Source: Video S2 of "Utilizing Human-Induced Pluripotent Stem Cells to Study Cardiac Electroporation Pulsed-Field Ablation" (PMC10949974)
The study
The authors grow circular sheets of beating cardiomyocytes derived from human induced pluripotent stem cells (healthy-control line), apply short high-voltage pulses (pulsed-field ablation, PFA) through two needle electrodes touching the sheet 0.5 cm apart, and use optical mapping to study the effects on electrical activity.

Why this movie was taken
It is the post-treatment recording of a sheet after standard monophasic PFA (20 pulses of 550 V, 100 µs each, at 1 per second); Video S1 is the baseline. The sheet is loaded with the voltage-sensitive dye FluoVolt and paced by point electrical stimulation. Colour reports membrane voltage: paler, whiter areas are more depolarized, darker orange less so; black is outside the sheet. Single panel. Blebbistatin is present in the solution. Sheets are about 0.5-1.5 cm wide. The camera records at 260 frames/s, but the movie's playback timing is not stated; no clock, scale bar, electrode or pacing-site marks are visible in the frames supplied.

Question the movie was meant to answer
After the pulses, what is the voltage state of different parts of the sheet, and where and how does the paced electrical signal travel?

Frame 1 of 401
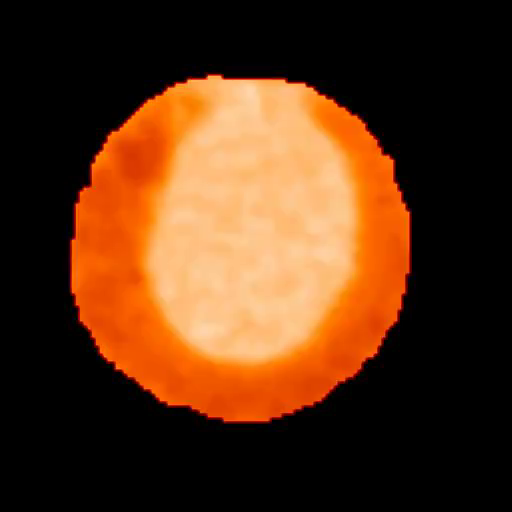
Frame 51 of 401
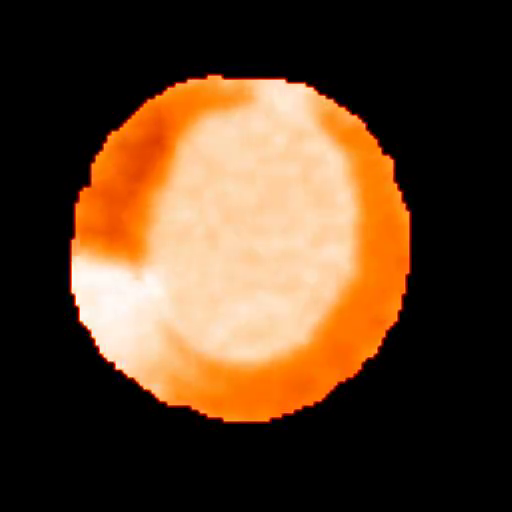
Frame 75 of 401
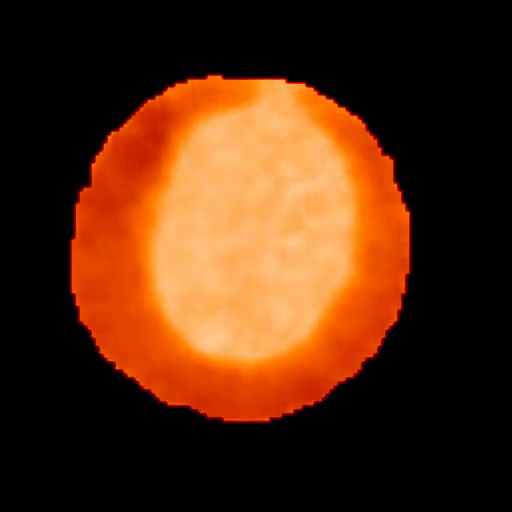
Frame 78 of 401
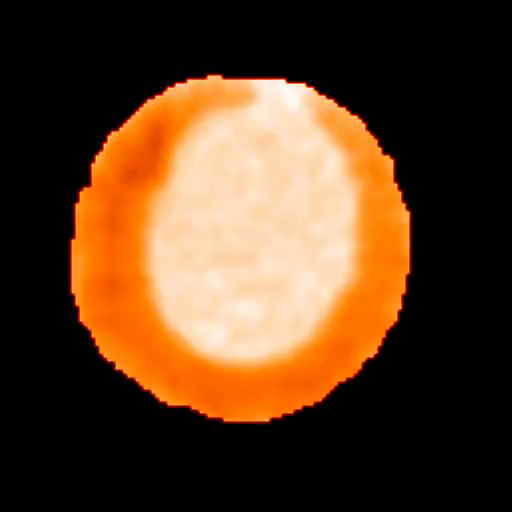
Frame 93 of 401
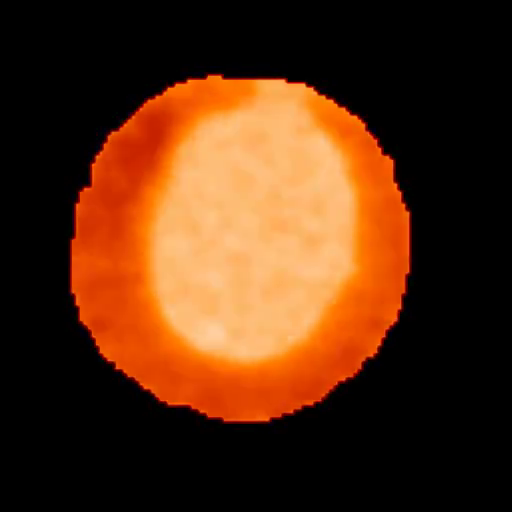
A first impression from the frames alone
The oval holds one nearly uniform intermediate voltage signal with a narrow edge, as if leaky cells share a second stable state. Seen: through six beats and every diastole the oval stays paler than resting rim but dimmer than firing rim, is nearly flat inside, and changes to rim level across a narrow band that does not measurably move. Established: the field between two needles is uneven, so graded pore density would be expected to give graded leak. Inference: coupled cardiomyocytes above a leak threshold may collapse to one depolarized level, while those below it return to rest, so the sheet turns a graded dose into two states. Simpler alternatives are leak saturating near 0 mV, spatial filtering, per-pixel normalization, or altered dye signal after the pulses.

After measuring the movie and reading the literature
Shocked heart-cell patch sits at one voltage level
In one recorded human heart-cell sheet, the patch silenced by high-voltage pulses shows almost the same partly 'on' voltage signal everywhere through six beats; saturated membrane leak would explain this without a second stable state, but the cause was not tested.

The tests that would settle the cause (microelectrodes, raw or ratiometric dye signal, a voltage series, gap-junction block) cannot be run from a movie. What follows is one lesion in one sheet over six beats, and the one other post-ablation movie, S4, does not show a raised plateau (different waveform and scaling).

After the pulses, the middle of the sheet goes silent and stays pale while paced waves run round it. The single level is real in the display: 0.882 against 0.667 in the resting rim, about three quarters of the action-potential height. In all six beats the spatial scatter is under 3% of that step. Beat-locked activity in the interior is essentially absent, and the border area changes by only 1.3%. Noise is alike inside and outside, so the level is not made by scaling each pixel to its own range.

"Narrow edge" needs correcting. The transition is 20-30 pixels wide, about 1.0-1.4 mm, roughly twice the estimated blur. It is lopsided in all six sectors fitted: short decay on the oval side, longer into living tissue, whatever blur is assumed. Action potentials shrink across the same band almost in proportion. Passive current spread from a very leaky region into a normal one should look like this, with some optical mixing.

In a rebuilt two-needle field model, field varies about four-fold between core quintiles while brightness does not follow it, for four assumed electrode orientations. A sheet model with ordinary leak and no second stable state gives an even flatter oval once leak greatly exceeds resting conductance. Three measurements fit less well: the centre is about 1% of the step dimmer than near the edge, the border does not follow one modelled field value, and a smooth linear dose gives a softer inner corner than most fits. A steep leak onset, dye or display nonlinearity could explain the last. Passive coupling would broaden the edge, not create two states; bistability remains possible but unnecessary.

Voltage near zero is inferred, and a lasting dye change could mimic it.

The paper already reports the silent, relatively depolarized lesion and shows the flat oval in Fig 2B; the passages read do not quantify flatness or edge. The nearest other paper, on excitable HEK monolayers, describes leak-driven sustained depolarization giving a smaller signal than an action potential. What is left as new is the measurement of flatness and edge shape in one lesion. The paper's Fig 3A shows outer lesion tissue recovering first; whether voltage level predicts recovery was not tested here.

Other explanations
(1) Dye or optical offset (FluoVolt redistribution, internal staining, swelling). For: one wavelength, no processing description; centre slightly dimmer; absent in S4. Against: level falls inside the AP range; Fluo-4 also shows a flat oval (Fig 5A), though it may share the problem. About 19%; may add to the leading cause. (2) Bistability: coupled cells in a second intrinsic stable state. For: two levels, sharp inner corner, static border. Against: not needed for flatness; a bistable front generally moves unless balanced or pinned, and the border barely moves; in a passive sheet coupling broadens an edge rather than sharpening it. No hysteresis, uncoupling or dose test. About 8%. (3) Per-pixel normalisation or mean subtraction: contradicted in S2 by equal noise and the core's offset; possible in S4. About 3%. (4) Spatial filtering makes the flatness: blur about 11 px against a 213 x 277 px oval. About 2%.

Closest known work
Nearest besides the source: PMC12223188 (opened, passages): S-HEK monolayers; with rising field APs lengthen and end in sustained depolarization attributed to non-selective leak; notes that complete depolarization (~0 mV) should give a somewhat smaller signal than an AP. Same mechanism as the leading explanation; differs in engineered cells, whole-field signal, no lesion border. PMC10949974 (opened): source; same depolarized silent lesion, flatness and edge not quantified in the passages read. PMC13710161 (opened, passages): sequel, prolonged depolarization at high field, gap-junction dependence of multiple APs. PMC7909657 (opened, passages): model of bistable cardiac cells in coupled sheets; not pulse-induced. PMC4608135, PMC8582473, PMC9612150, PMC10326317: search listings only. Left as new: only the measured flatness and asymmetric edge of one lesion.

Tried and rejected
Within-movie per-pixel normalisation; mean subtraction and clipping; pre-existing S1 pattern (r -0.05); dose gradient in the oval at four electrode orientations (none, but electrode positions are assumed); moving border (-1.3%). My earlier claim of a leak jump of ten-fold or more is softened, because fitted inner decay depends on assumed blur. First wavefront width was contaminated by background; redone in a check (19-25 px), but it includes propagation, so it is not a blur measure. A check crashed, rerun as a check. One literature search found nothing relevant.

